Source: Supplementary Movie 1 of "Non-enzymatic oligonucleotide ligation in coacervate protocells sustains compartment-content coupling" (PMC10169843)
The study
The authors mix a short self-complementary DNA (the 12-base Dickerson dodecamer, DD) with azoTAB, a positively charged azobenzene molecule that light can switch between a trans and a cis form. They study how salt and light affect the phases these mixtures form, and how the phases affect enzyme-free joining of DNA strands. There are no cells; the droplets are membrane-free model protocells.

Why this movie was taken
It is part of the basic description of how the mixture responds to light. It shows trans-azoTAB/DD coacervate micro-droplets in salt solution, exposed to UV light (365 nm in the methods), which converts trans-azoTAB to cis-azoTAB. No ligation reagent is mentioned for this movie. The salt concentration and droplet type (liquid crystalline or isotropic) are not stated, nor is the exact moment UV was switched on. Single panel, grey-level transmitted-light optical microscopy, no fluorescent marker. 31 frames, shown in real time at 10 frames per second; the printed clock runs from 0 to 3 s. Scale bar 20 µm.

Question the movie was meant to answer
Does UV light change the droplets, and if so how and how fast?

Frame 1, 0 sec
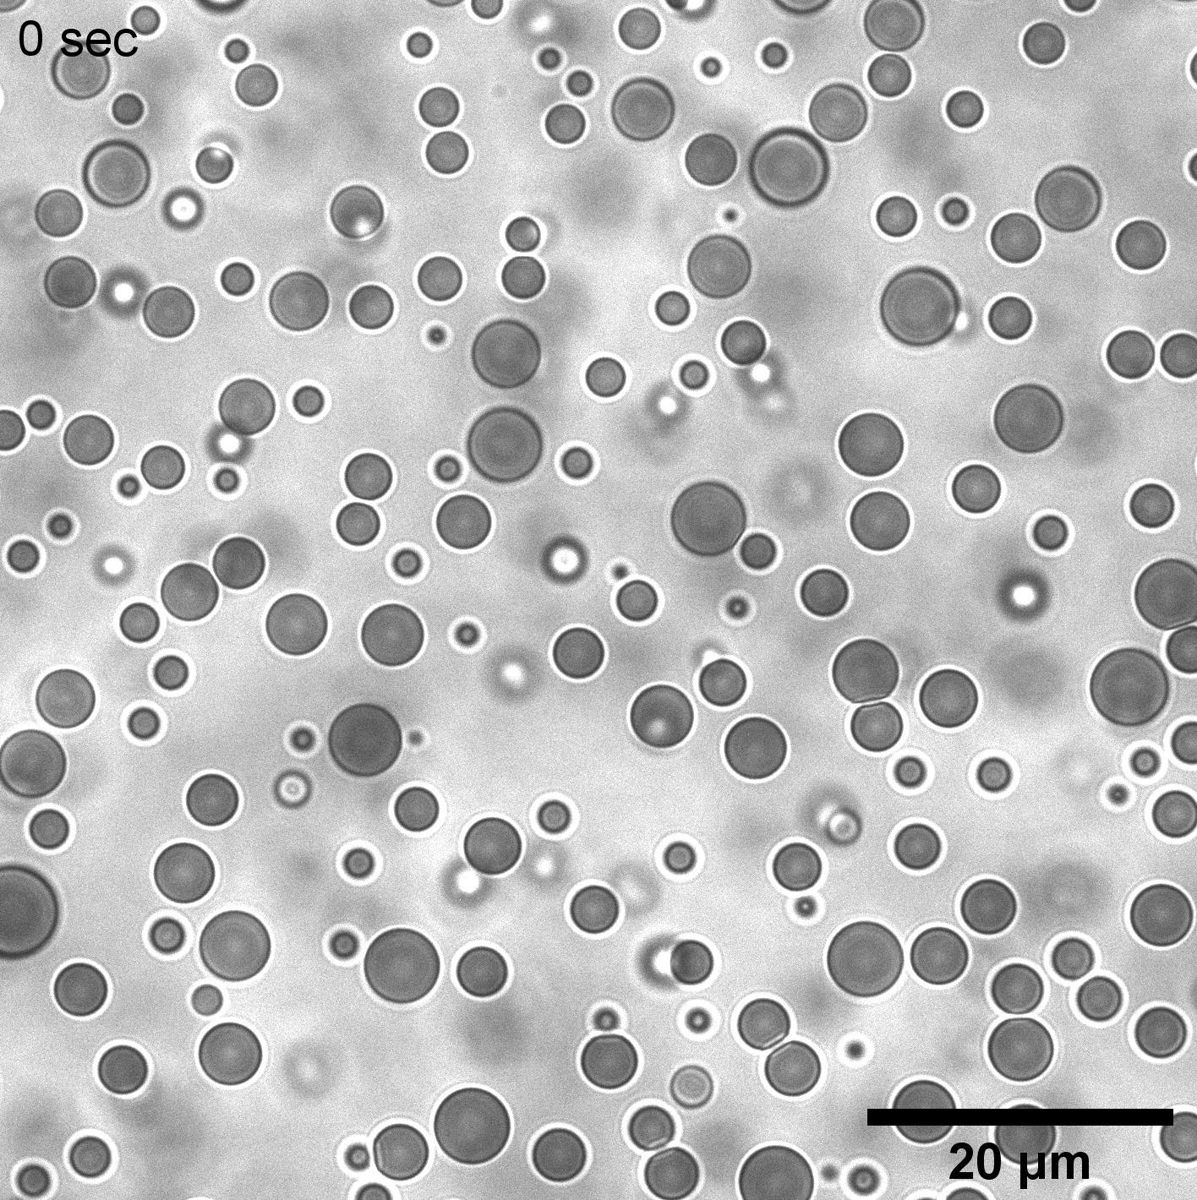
These membrane-free protocells are coacervate droplets in which negatively charged DNA and positively charged trans-azoTAB have condensed out of salt water. The self-complementary 12-mers pair into short duplexes whose phosphates attract azoTAB's cationic heads, with release of small counterions helping to drive condensation. The flat, fairly nonpolar trans-azobenzene tails probably add cohesion by packing together, while salt screens the charge attraction. UV converts trans to the bent, more polar cis form, which in related azobenzene surfactants associates less well and binds DNA more weakly. The experiment therefore asks whether changing one molecule's shape can loosen or dissolve the whole compartment, and how fast.

At clock 0 the condensed phase looks intact. Droplets about 1–6 µm across have sharp edges and nearly uniform interiors without vacuoles, and their roundness fits a liquid shaped by interfacial tension; blurred ones lie at other depths. Several neighbours touch yet remain separate, with a narrow line at the contact, so a thin film of dilute phase probably still delays fusion, although overlapping optical halos could exaggerate the flattening. Nothing yet shows a UV response, but UV onset is unstated. Plain transmitted light also cannot tell liquid-crystalline from isotropic order.

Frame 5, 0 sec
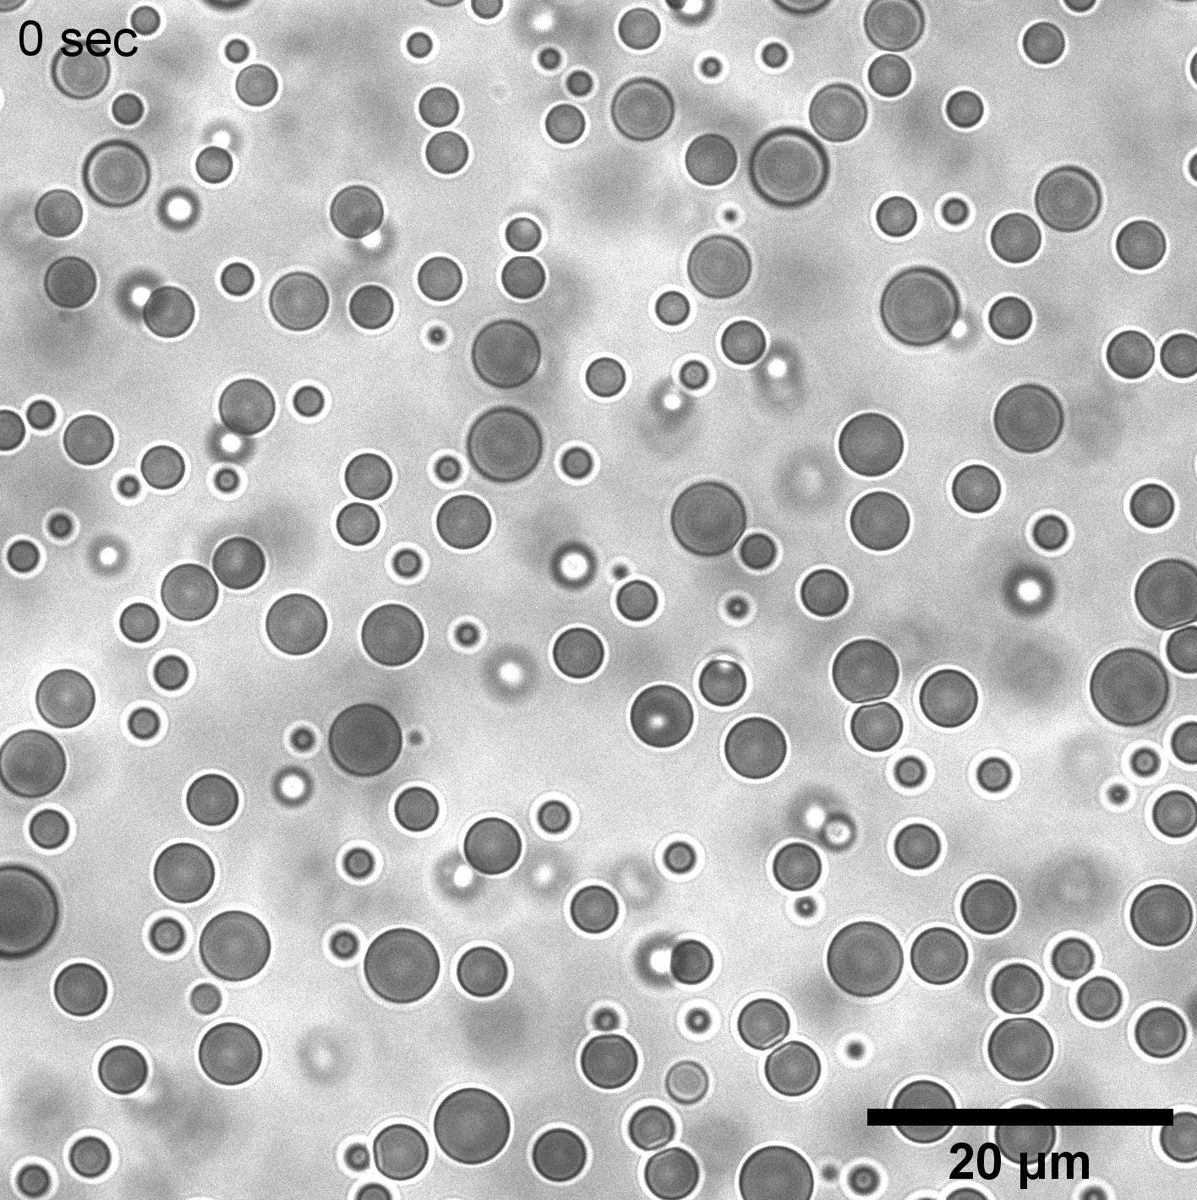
The DNA–trans-azoTAB condensed phase is still holding together, with no visible UV response over these 0.4 s. The sharply focused droplets keep their diameter, edge and smooth interior, so either the lamp is not yet on or too little azoTAB has switched to cis to weaken cohesion. Touching pairs also stay separate behind the same contact line, so the barrier to fusion lasts much longer than a frame.

Motion divides the droplets into two groups. The focused ones barely move, probably because they have settled on the glass and stick or wet there. Small out-of-focus droplets wander up to about 1 µm in differing directions, as expected for Brownian motion of micrometre-sized particles in water and unlike a shared flow. One bright spot over a larger droplet slides outside its rim, so it is a separate droplet at another depth, not an internal vacuole; the spots on other droplets may have the same origin.

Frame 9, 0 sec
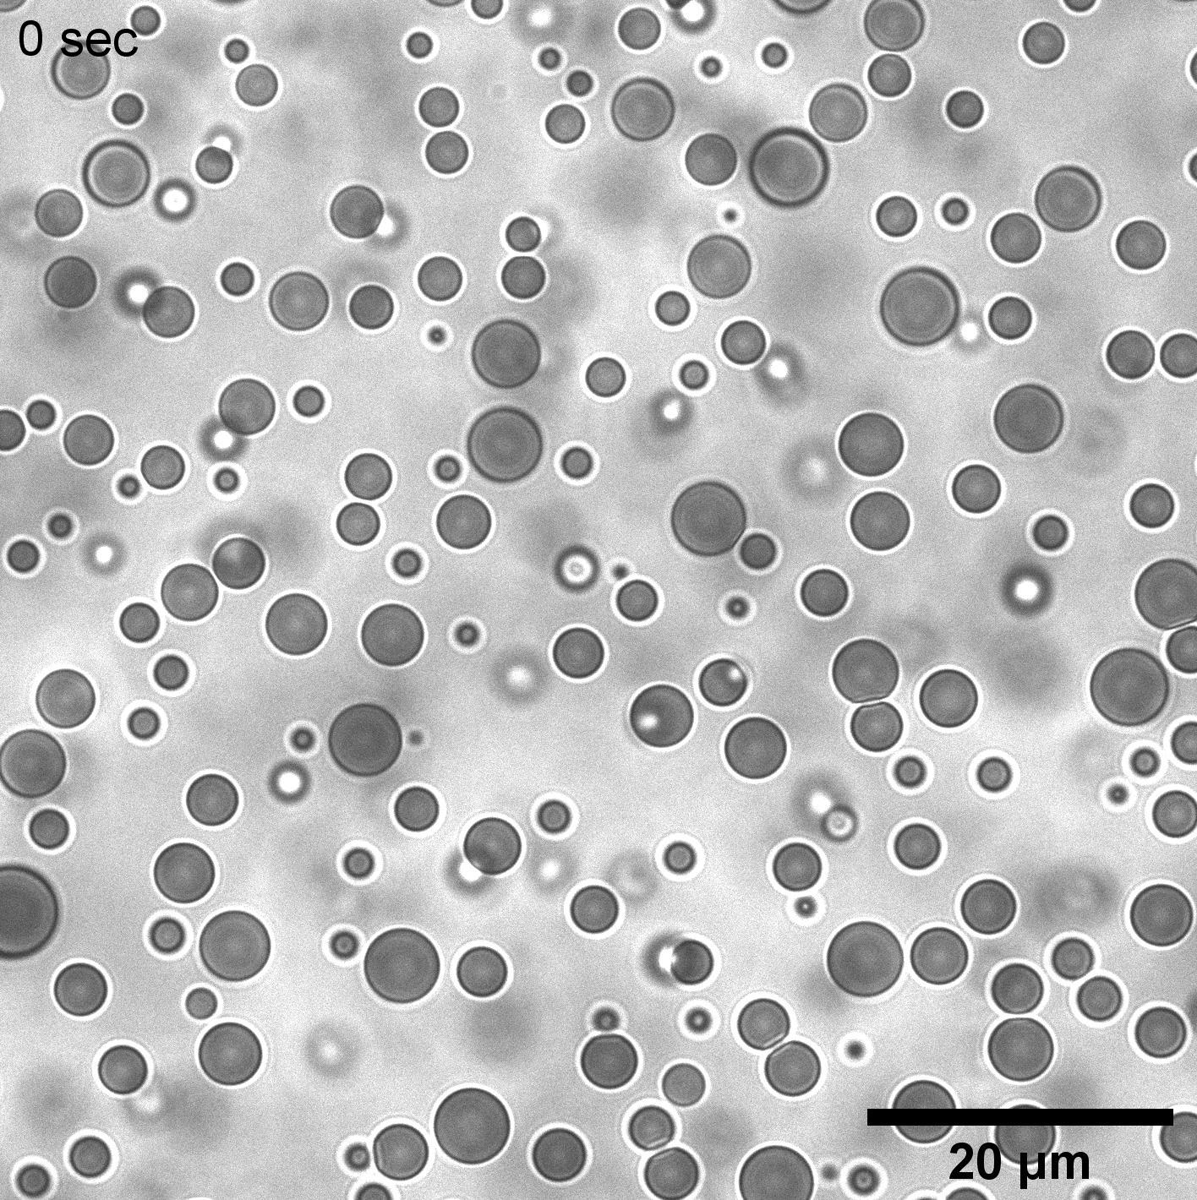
The coacervate phase still shows no UV response almost a second into the movie. The focused droplets keep their diameters, sharp rims and even interiors, and touching pairs remain unfused behind the same contact lines. If UV is already on, too little cis-azoTAB has probably built up to weaken the DNA–surfactant network visibly; if it is not, this is simply the resting state.

The changes that do occur come from suspended droplets diffusing, now also in depth. A pale droplet near the bottom of the field becomes darker and crisper as it drifts toward focus, and another swaps its bright centre for a small ring, so neither change in contrast need mean a change in composition. The bright spot on one mid-sized droplet moves from its edge inward, with a faint arc crossing the host's rim. This supports the earlier suggestion that such spots are separate droplets at another depth rather than UV-induced vacuoles.

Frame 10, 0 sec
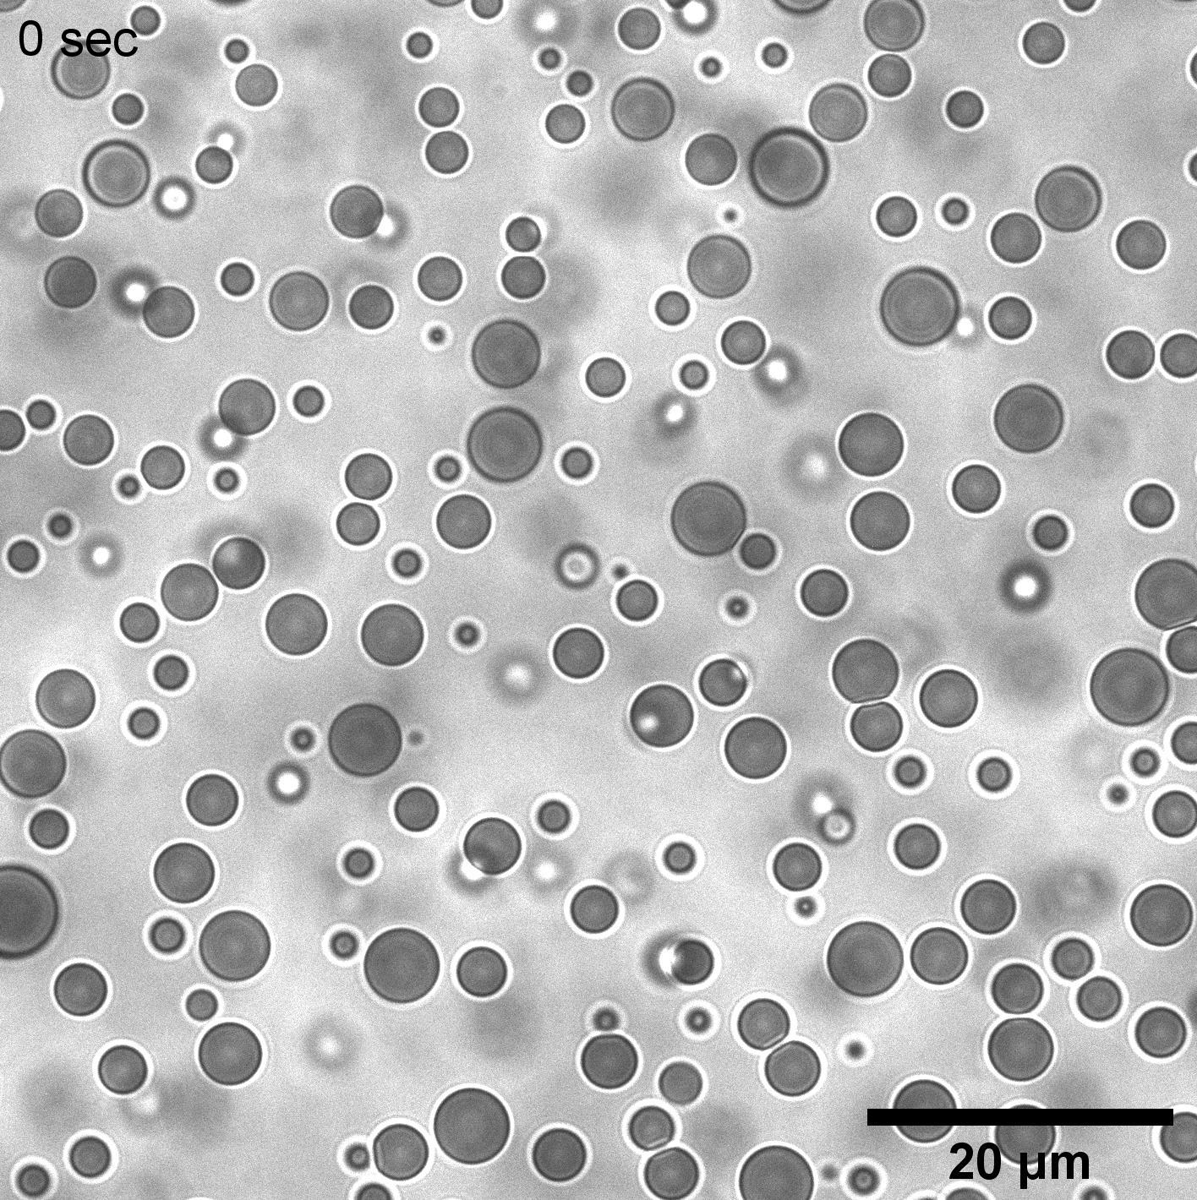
The coacervate phase is still intact. Focused droplets keep their diameters, dark rims and smooth interiors, and touching pairs remain unfused behind their contact lines, so DNA–azoTAB cohesion has not visibly weakened. The transmitted light does dim evenly across the field by about 1%, more than in any earlier step. That could be the first sign that UV is on, because newly formed cis-azobenzene absorbs more blue light than trans, but a flicker of the lamp would look the same.

Otherwise the visible activity is diffusion. Suspended droplets step by roughly 0.1–0.3 µm with no shared direction, as expected for Brownian motion without flow. The droplet near the bottom of the field that drifted into focus still shifts slightly, so not every droplet in this plane is stuck to the glass.

The bright spot on one mid-sized droplet slips back toward its host's rim, again fitting a separate droplet at another depth. The spot on its larger neighbour barely moves in this step but has wandered by more than half a micrometre since the start, and its dark surround now crosses the host's rim, so it too is probably a separate droplet rather than a vacuole.

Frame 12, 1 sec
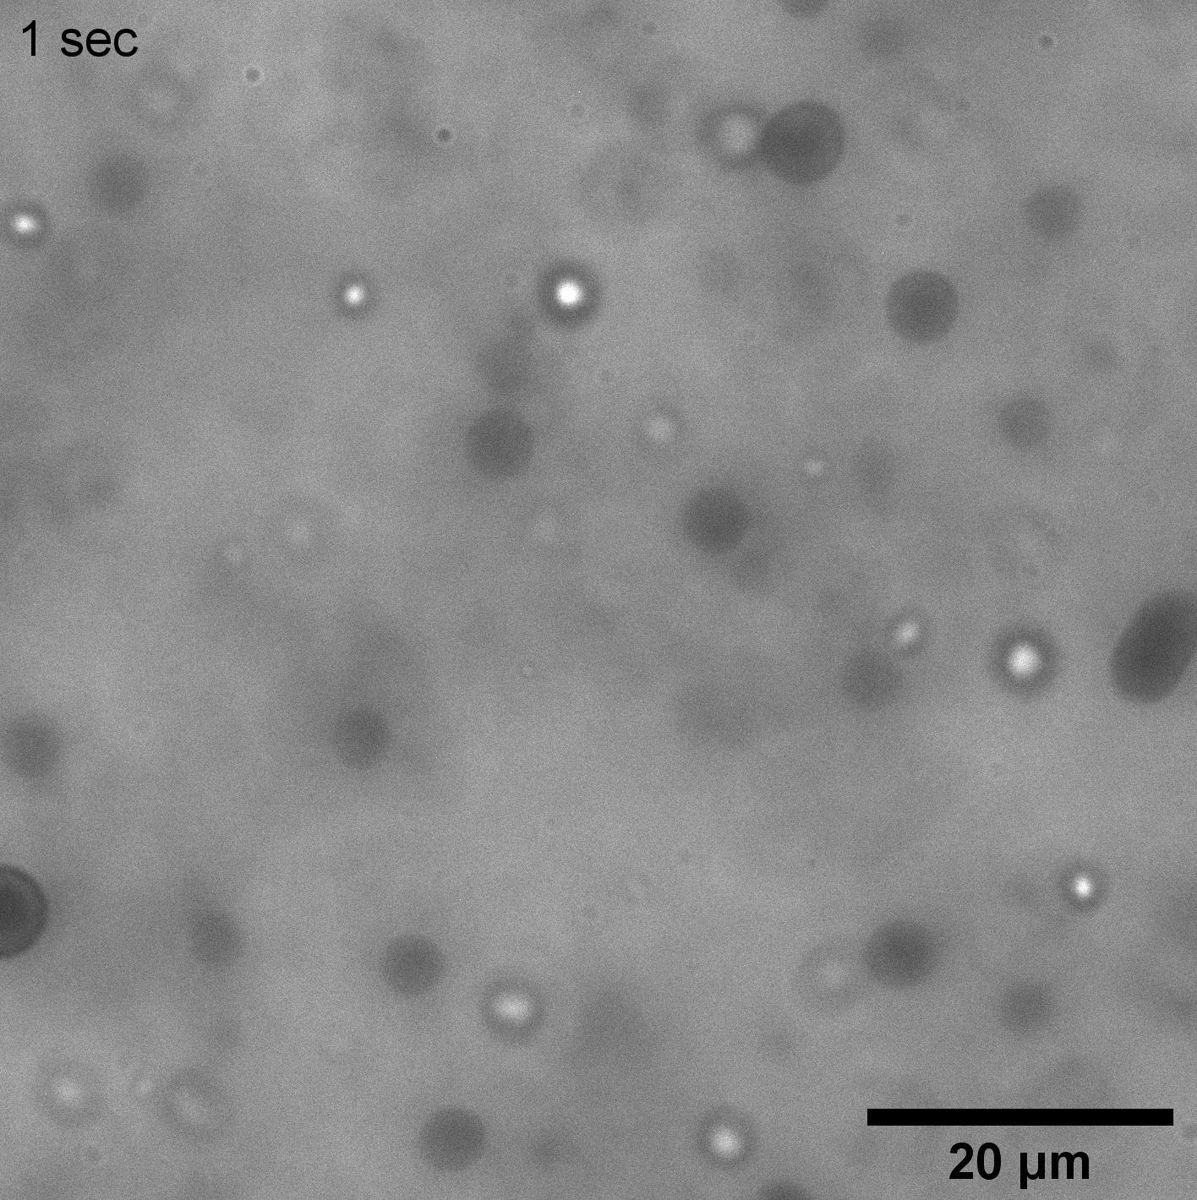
The UV response has arrived: within 0.2 s the condensed phase fuses, shrinks and largely dissolves. Fusion and loss of material start together. In the first 0.1 s many touching pairs that had stayed separate merge, while droplets about 2 µm across or less already shrink, some to half their width, and larger ones keep their outlines. The merged droplets hold roughly 85% of their partners' combined volume, so they are losing material as they fuse. Several pairs show their before and after outlines superimposed, so coalescence took only part of one exposure, as expected for a runny liquid. Partners met in the middle, so they were not firmly stuck to the glass. At the right edge two large droplets have joined later into an elongated one, still relaxing under interfacial tension.

Most small droplets are now gone, as expected when material leaves through the surface. Isolated survivors are mainly former large ones, such as some shrunken from about 4.9 to 3.8 µm, mostly with faint, soft edges. Cis-azoTAB probably packs and binds DNA too weakly to hold the network, letting both components escape and water enter. Refocusing could soften edges, but not produce mergers. The field also darkens, which could reflect absorption by cis-azoTAB or altered illumination. Persisting bright-centred droplets at other depths show that dissolution is incomplete.

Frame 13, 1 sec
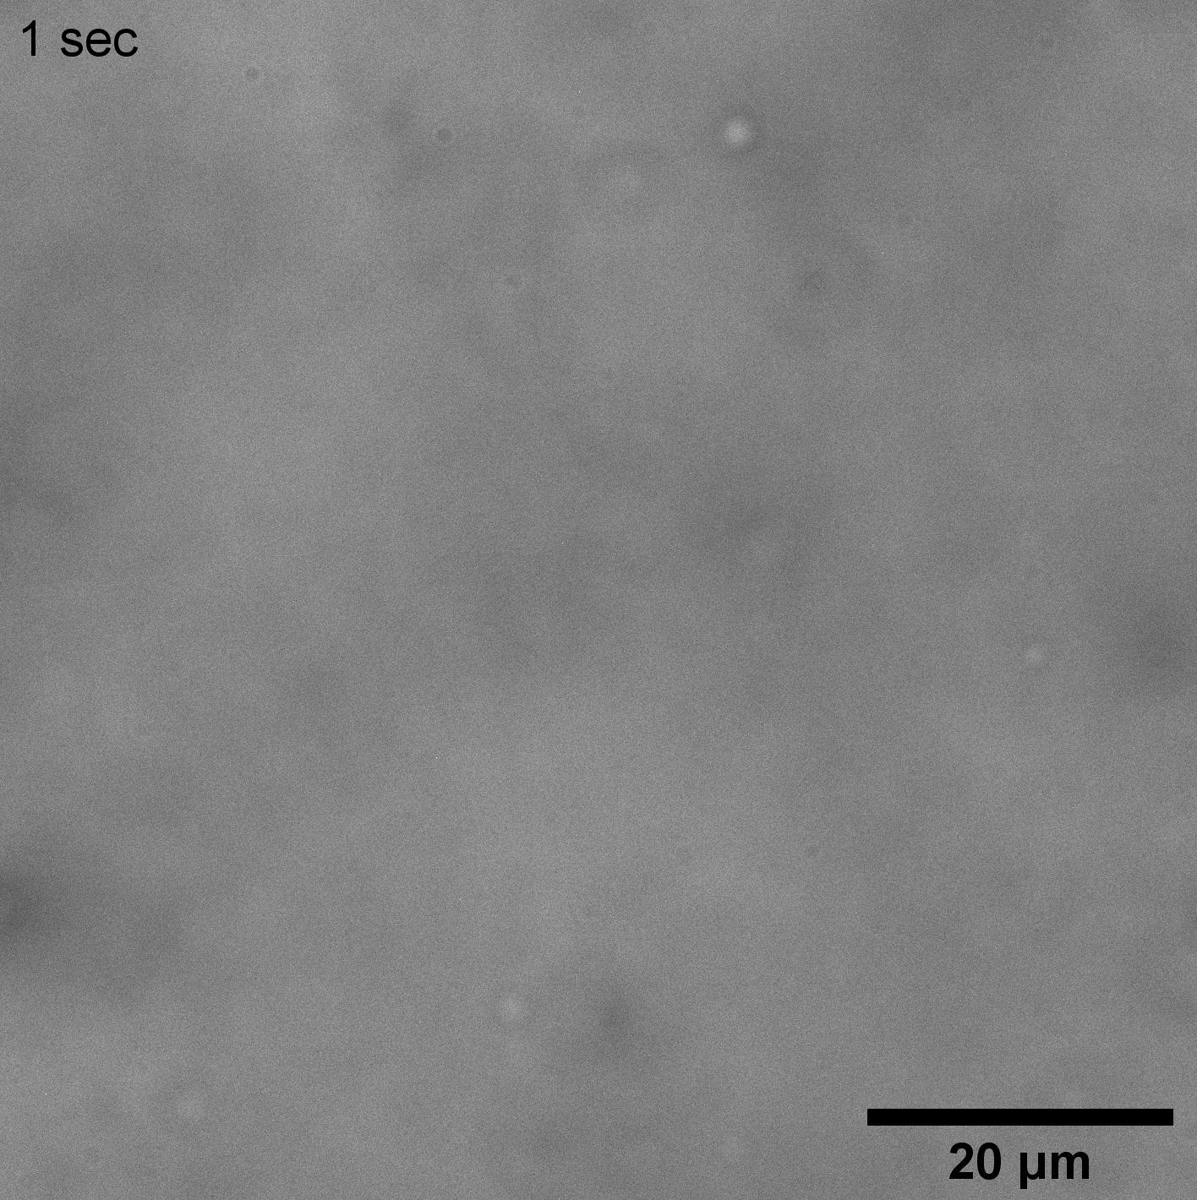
The UV-exposed coacervate phase has now almost completely dissolved. Every outlined survivor is gone, including the droplet of about 6 µm at the left edge, which was still outlined only 0.1 s ago, so radii of 2–3 µm are lost within 0.1–0.2 s. Most bright-centred droplets at other depths have vanished too. Refocusing should have brought some of these into focus, so the loss is real and extends through the visible depth.

The large fused droplet at the right edge has left only a broad, faint shadow, as has the one at the left edge. These are probably DNA and azoTAB still diffusing away, though out-of-focus remnants could look similar. The few dim bright spots fit the last shrinking droplets, several near earlier bright-centred ones.

Such speed suggests that cis-azoTAB formed throughout the droplets and the mixture left its two-phase region, with fusion only a brief part of the break-up. Dissolution means the assemblies dispersed; it does not show that the DNA duplexes separated.

